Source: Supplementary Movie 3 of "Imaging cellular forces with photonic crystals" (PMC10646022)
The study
The authors culture cells on a soft hydrogel (20 kPa, about 24 µm thick, collagen-coated) containing regularly spaced silica nanoparticles. Its structural colour depends on local gel thickness, so a colour camera on a reflected-light microscope can map vertical deformation and, by calculation, vertical force, without a force-free reference image.

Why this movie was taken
To follow vertical forces in a heart cell sheet during drug treatment. Primary neonatal rat heart cells (mainly ventricular) were cultured on the gel for 14 days. Epinephrine (0.1 nM) and later acetylcholine (100 nM) were added during recording. Original colour video, single panel, 10x objective; no fluorescent label. The unstrained gel is green to yellow; a shift towards blue means the gel is pushed down, a shift towards yellow or red means it is pulled up. No clock or scale bar is visible in the two frames supplied. The text puts the additions at about 1 and 27 s, the methods at 6 and 34 s; how these map onto the file, and its frame rate, are uncertain.

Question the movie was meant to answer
Does the colour pattern of the sheet change over time during the drug treatments, and if so when, where and how?

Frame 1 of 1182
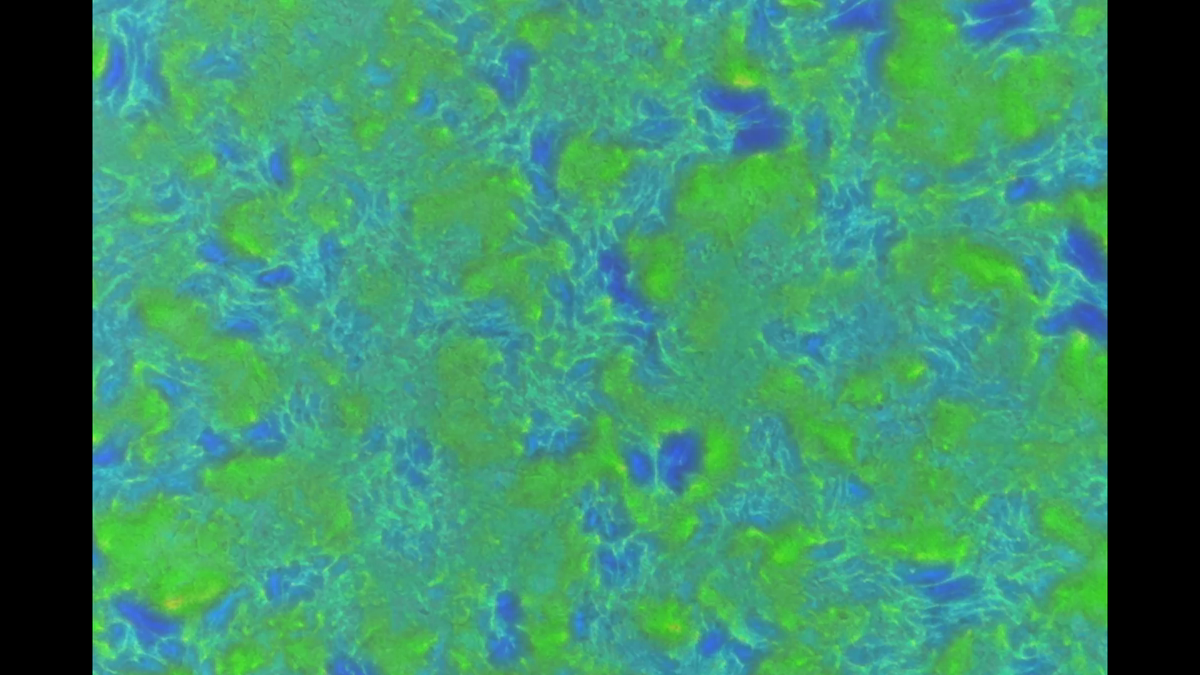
This is a confluent sheet of heart cells gripping a soft collagen-coated gel, and even in this single frame it holds the gel under uneven vertical load. A 14-day neonatal rat culture usually mixes ventricular myocytes with fibroblasts, though nothing here labels either. In such cultures, myocytes coupled by gap junctions beat spontaneously: each action potential admits calcium, the sarcoplasmic reticulum releases more, and actomyosin shortens and pulls on the gel through adhesions. Cells pulling inward typically lift the gel near their adhesions and press it down beneath their bodies.

The frame fits that balance. Compact, cell-sized to multicellular spots are strongly pressed down, often directly beside broad patches of near-unstrained or slightly raised gel, with a few small, more strongly raised points. Fine branching lines, less depressed than the gel between them, probably mark tensed cell edges or actin bundles and their adhesions. One frame cannot separate steady tension from a moment within a beat.

The drugs will test how receptors tune this force. Epinephrine, through β-adrenergic receptors, cAMP and PKA, normally makes beats faster and stronger; acetylcholine, through M2 receptors, opposes cAMP signalling and opens potassium channels, slowing beating. This pattern is the reference for later changes.

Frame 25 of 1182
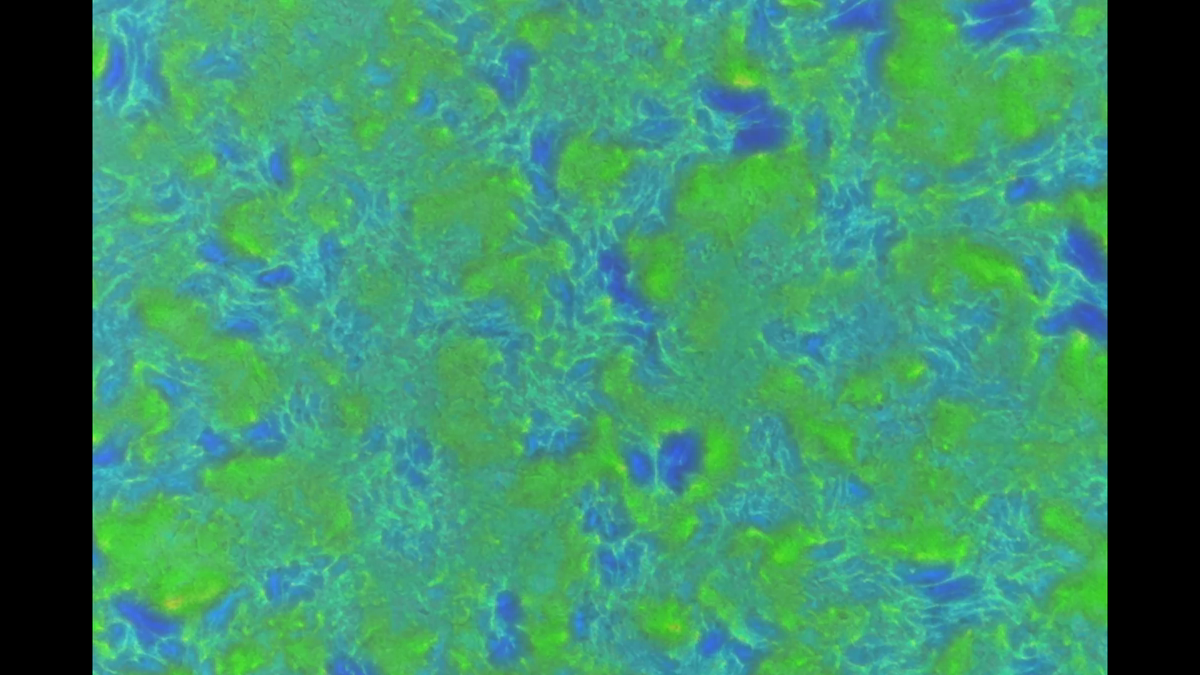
The sheet is holding a steady load, and only one small cell group, near the upper margin of the field, contracts. Over roughly ten frames this group presses its gel down beneath itself and sharpens the raised lines beside it, then relaxes almost fully by the current frame. Nothing else in the sheet follows, so this is a local twitch that its neighbours do not pick up. Probably a few myocytes released calcium or fired spontaneously without recruiting the rest through gap junctions.

Elsewhere the strongly pressed-down spots, the raised patches and the branching lines keep their places and strength, including the closely paired depressions near the centre. An elastic gel should spring back when released, so much of this pattern is probably sustained actomyosin tension through adhesions, with fibroblasts and resting myocytes both possible contributors. Some fixed unevenness in gel thickness could add to it.

With the drug timing uncertain, this near-stillness cannot show whether epinephrine has arrived.

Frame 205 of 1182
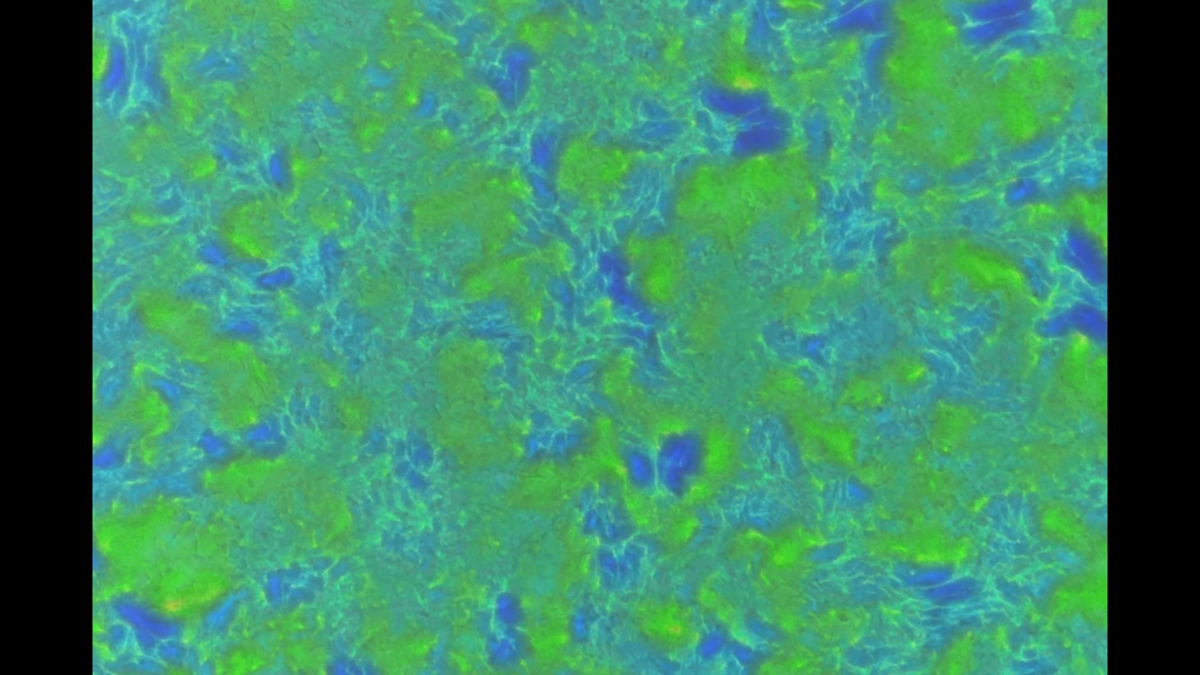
The sheet still carries the same standing load and no coordinated contraction crosses it, so its myocytes are electrically quiet as a group. The paired depressions near the centre, the broad near-unstrained or slightly raised patches and the branching lines keep their strength. Only the small group near the upper margin probably makes one more faint twitch, around frames 149–165, without spreading.

This long hold strengthens the case that most of the pattern is not a passing phase of a beat. Steady actomyosin tension probably maintains it, although fixed unevenness in the gel would look equally stable.

From about frame 93 the whole field slides by a couple of pixels and has not yet returned. The dish may have been disturbed, possibly by adding epinephrine, but nothing identifies the cause. If the drug has arrived, it has not yet started a beat or reset the baseline. A delay would be plausible: in neonatal mouse myocytes even 10 µM epinephrine took about 5 minutes to reach its full effect on rate (PMC4991819), and 0.1 nM is far weaker.

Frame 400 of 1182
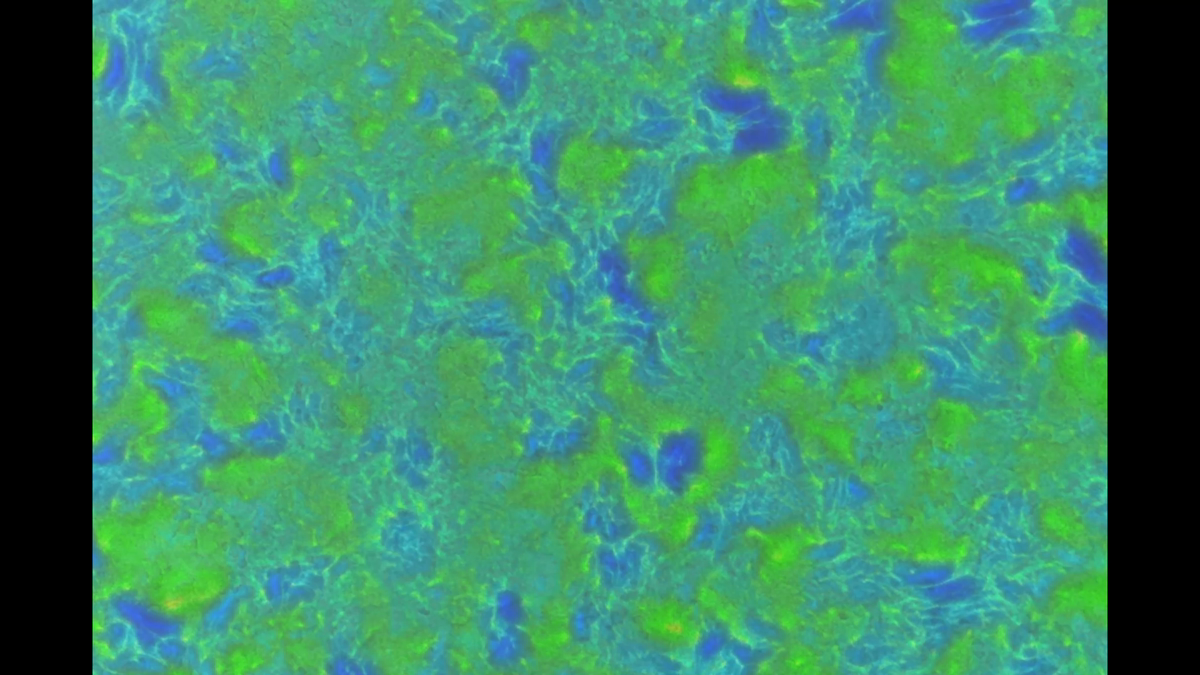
The sheet has begun to beat. After the long quiet, groups of myocytes contract together from about frame 223: two contractions, a rest of some 55 frames, two more from about 300, then repeated beating from about 352 that settles to one beat every 18 frames or so. Contractions that follow a rest last longer, about 12–14 frames at half height against 9–11 for those close behind another.

On the right side, a patch many cells wide mostly lifts its gel within about four frames, brightening its branching lines, while other gel is pressed down, including just below that patch and under a compact group beside the paired central depressions. The rapid rise fits sarcoplasmic calcium release driving actomyosin, and the slower fall fits SERCA reuptake; the current frame catches the patch most of the way relaxed. A compact cluster at lower left follows by up to about two frames and a group at the left margin by about 1.5–4.5, so excitation probably reaches them from the right side through gap junctions.

The compact group beside the paired depressions now relaxes less fully between beats than at first. The depressions themselves barely follow the beat.

Onset from silence is the direction expected of epinephrine, but a spontaneous start or a disturbed dish, still sliding back into place as beating began, would look the same.

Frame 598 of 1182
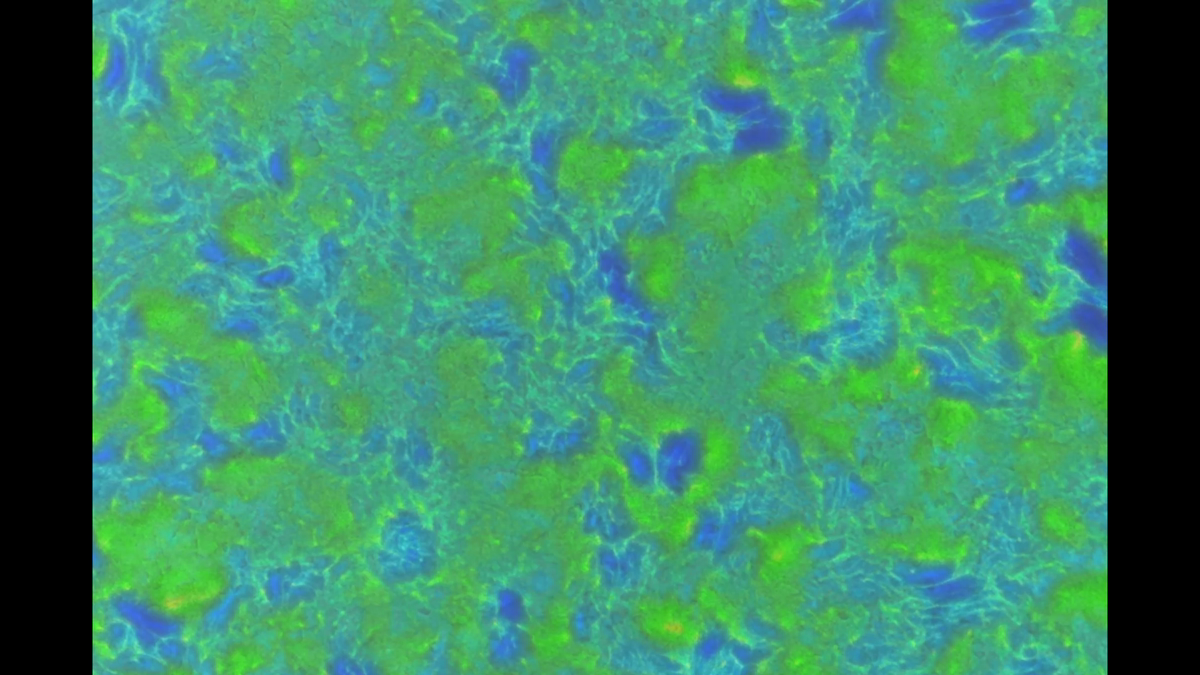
The myocytes beat steadily, 11 contractions about 18 frames apart, but they no longer return the gel to its original resting load. Several compact groups, most clearly the one beside the paired central depressions, press a little deeper between beats with each cycle. Myocytes relaxing incompletely as diastolic calcium rises could do this; so could slow settling of a water-filled gel under repeated loading. Twitch size in the right-hand patch stays nearly constant, so it is the floor that moves rather than the stroke.

The route of excitation also changes. Up to about frame 461 the group at the left margin contracts two to three frames after the right-hand patch; from about frame 498 it leads by roughly one frame in every beat, along with groups near the upper margin. A different pacemaking site has probably captured the sheet without an obvious jump in rate. The compact lower-left cluster keeps trailing the right-hand patch by about half a frame to two, which favours conducted excitation over an independent rhythm.

During the latest beat the right-hand patch tightens within about four frames, holds, and has only begun to relax in the current frame. If acetylcholine has arrived, it has not stopped or visibly slowed these cells.

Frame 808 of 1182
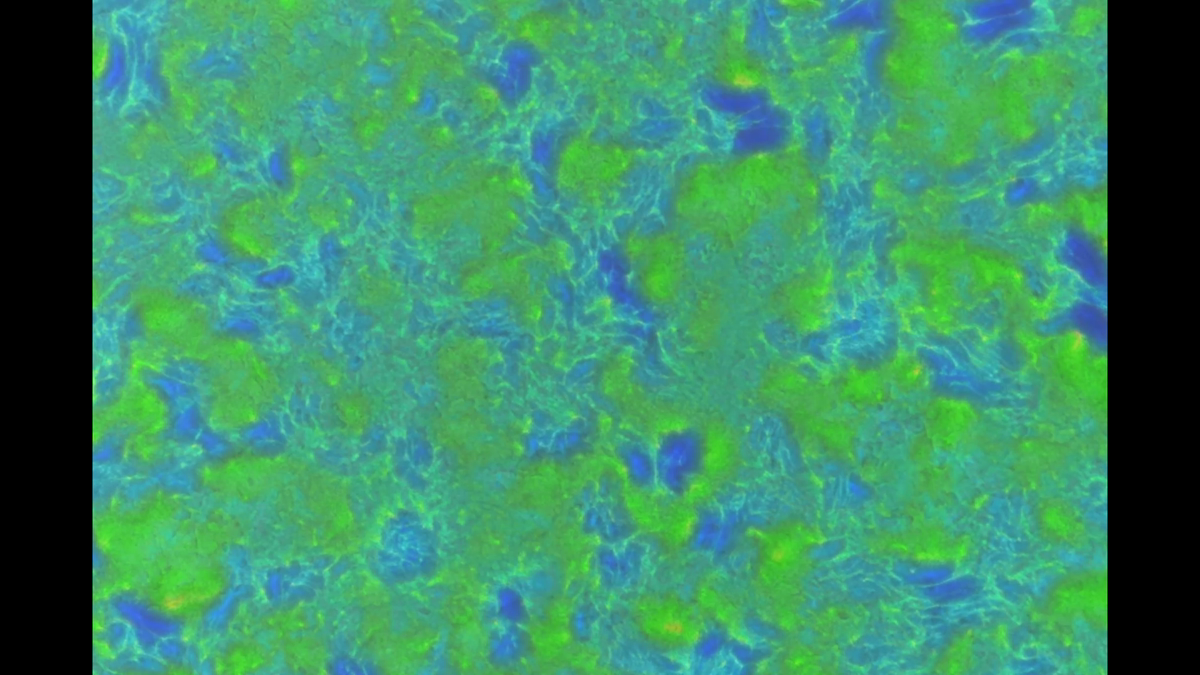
The myocyte groups beat at an unchanged pace, one contraction about every 18 frames as in the previous interval, while the resting load keeps building. The compact group beside the paired central depressions and several others, at lower left and near the upper margin, press deeper between beats than before, and the right-hand patch now rests lower too. Its twitch stays the same size. Rising diastolic tension or slow settling of the gel could lower this floor; an unchanged stroke argues against a large change in calcium release per beat.

The patch on the right stays tight for several frames, relaxes over roughly four, rests briefly, then goes from relaxed to strongly tensed within about two frames of the current one. Fast onset and slower release fit abrupt calcium release and crossbridge activation, followed by gradual SERCA uptake.

The left-margin group keeps leading the right-hand patch by about one frame, and the lower-left cluster keeps following it by about half a frame, so the newer pacemaking site probably still drives the sheet.

With rate and twitch strength both steady, this interval shows neither acceleration expected of epinephrine nor slowing expected of acetylcholine.

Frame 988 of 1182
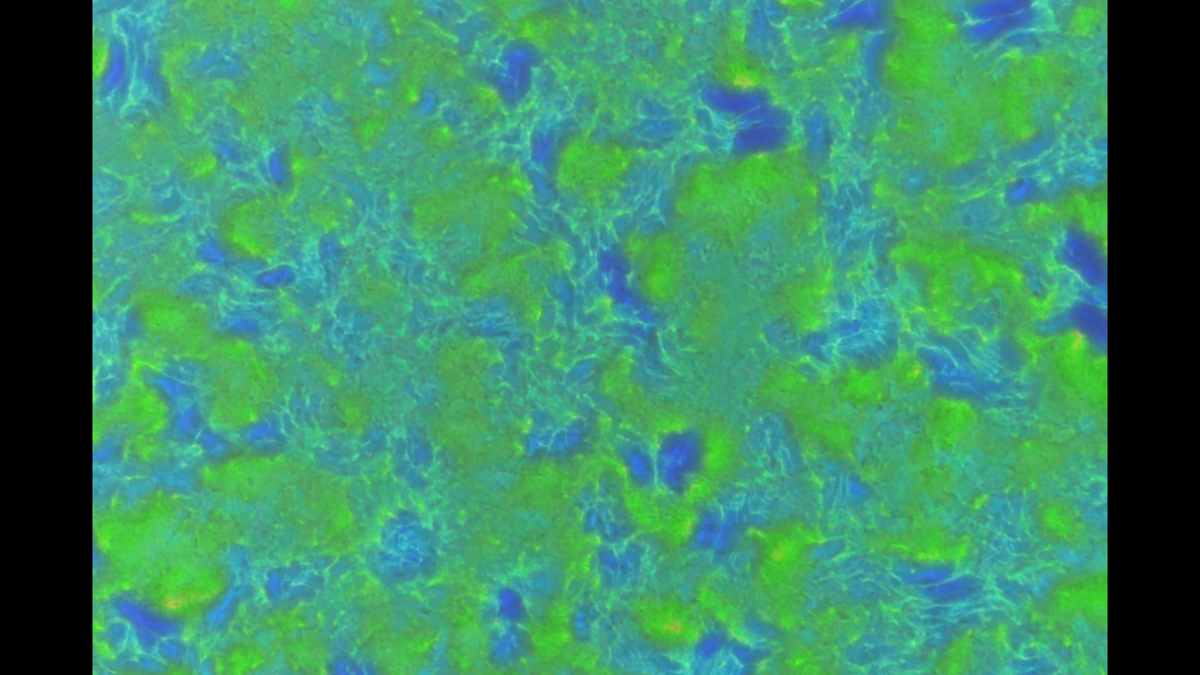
The myocyte groups keep beating at a similar strength and pace, so this interval shows no clear drug effect on the beat. Contractions of the right-hand patch remain about 18 frames apart, and their size does not change across the interval. The patch again stays tight for several frames, relaxes over about four, and tightens within two, so calcium release and reuptake show no obvious retiming.

The resting load still creeps down at the compact groups and in the right-hand patch, but more slowly than before, as though beating and recovery between beats are approaching balance. A passive gel settling under a repeated load would level off in the same way.

The left-margin group still leads the right-hand patch and the compact cluster at lower left still trails it, so their probable electrical coupling and the present pacemaking site persist.

If acetylcholine arrived in this interval, it has not visibly slowed these beats. Delay is plausible: 100 µM carbachol took about 33 s to act fully on stem-cell-derived heart cells (PMC8721037), and half-activating the small GIRK current of mouse ventricular myocytes needed about 5 µM (PMC5775354), well above 100 nM.

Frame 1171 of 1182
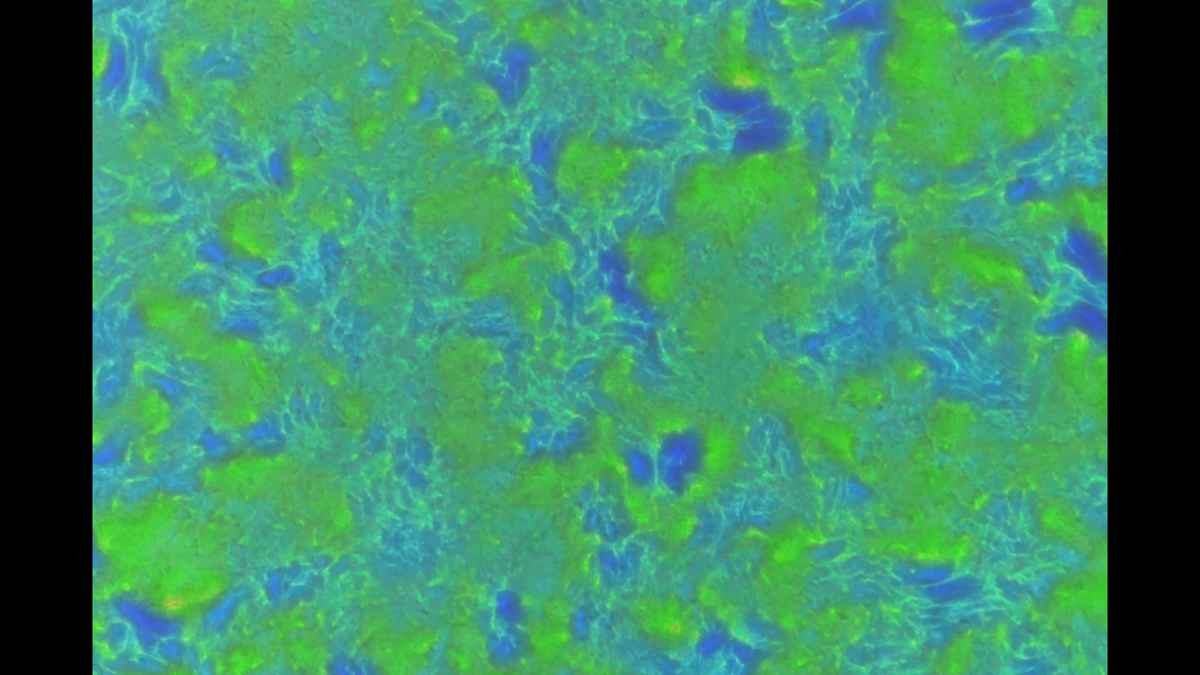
Coordinated beating has stopped. The sheet completes one last contraction, relaxed by about frame 1003, and then misses every expected beat for some 170 frames. The right-hand patch, the left-margin group and the lower-left cluster all fall silent together with no preceding slowdown, so shared pacing or its spread has probably failed rather than contraction locally.

The myocytes are not all inactive. From about frame 1033, single small groups twitch one at a time, each for about ten frames: near the upper margin, at lower left, and in parts of the right-hand patch, where one end contracts around frame 1111 and an adjoining region several frames later. These are sites that moved during beating. Local calcium waves, or firing too weak to recruit neighbours, are likely explanations.

The resting load partly unwinds. The compact groups that had sunk deeper during beating recover about a third to two thirds of the way, quickly at first, then slowly; the right-hand patch stays pressed down. The paired depressions persist.

Acetylcholine acting through M2 receptors, with GIRK channels opening in pacemaking cells and cAMP falling, fits this arrest. So would a spontaneous pause like the earlier rests, though this one is longer.

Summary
Heart cells sustain a standing load on the gel through adhesions, and beating myocytes add brief twitches to it. Until about frame 223 the sheet is quiet except for one or two small, isolated twitches near the upper margin. It then contracts in two pairs (from about 223 and 300), and from about 352 beats regularly, one beat per roughly 18 frames, 40 contractions in all. Each twitch mainly lifts gel under the right-hand patch and presses it down elsewhere, probably as calcium-driven myocytes shorten between anchors. The last contraction begins near 987 and has relaxed by about 1003. No coordinated beat follows for some 170 frames, but small groups twitch singly.

Resting load also changes. During beating, compact cell groups sink progressively deeper between beats while twitch size stays nearly constant; after arrest most of them partly recover, but the right-hand patch stays pressed down. The paired central depressions hardly change, held by steady tension or uneven gel.

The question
Largely answered for when and where, only partly for why. The pattern is almost static to 223, twitches in groups across the right, left and lower parts of the sheet to about 1003, then shows only local twitches and slow recovery. Onset then arrest is the order expected from epinephrine through β-receptors and acetylcholine through M2 receptors. If the file runs at 30 frames per second, beating starts near 7 s and the first missed beat falls near 33 s, close to the methods' 6 and 34 s, though that arrest would slightly precede the second addition. The rate is unconfirmed. The field shifts slightly between about 93 and 260, possibly from handling the dish; no such shift marks the arrest. Both doses are low, and carbachol acts slowly in related cells (PMC8721037). An untreated-looking 7-day sheet in the same study beats without pause, but it is a different culture, so spontaneous or flow-triggered changes remain possible.

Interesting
1. The sheet changes its leader. The left-margin group trails the right-hand patch by about 1.5–4.5 frames in most beats up to 461, then leads by about one from 498 onward, with no clear jump in rate. A second pacemaking site probably takes over. I am confident of the reversal, though lags are near the sampling limit. Fast voltage mapping would locate the sites.

2. Resting load ratchets up with beating and partly unwinds afterwards, while the 7-day sheet shows no comparable drift. Rising diastolic calcium could cause it, but slow fluid flow in the gel could mimic it. Calcium imaging, blebbistatin, and cyclic loading of a cell-free gel would separate these.

3. After arrest, at least a dozen local twitches appear at sites that had been beating, against one or two before onset. Drifting debris would not repeatedly choose those sites. β-adrenergic tone can raise diastolic calcium leak (PMC3911966), so loaded stores may release waves that fail to spread; the mechanism is a guess. Calcium imaging with ryanodine-receptor block, and separately atropine, would test it.

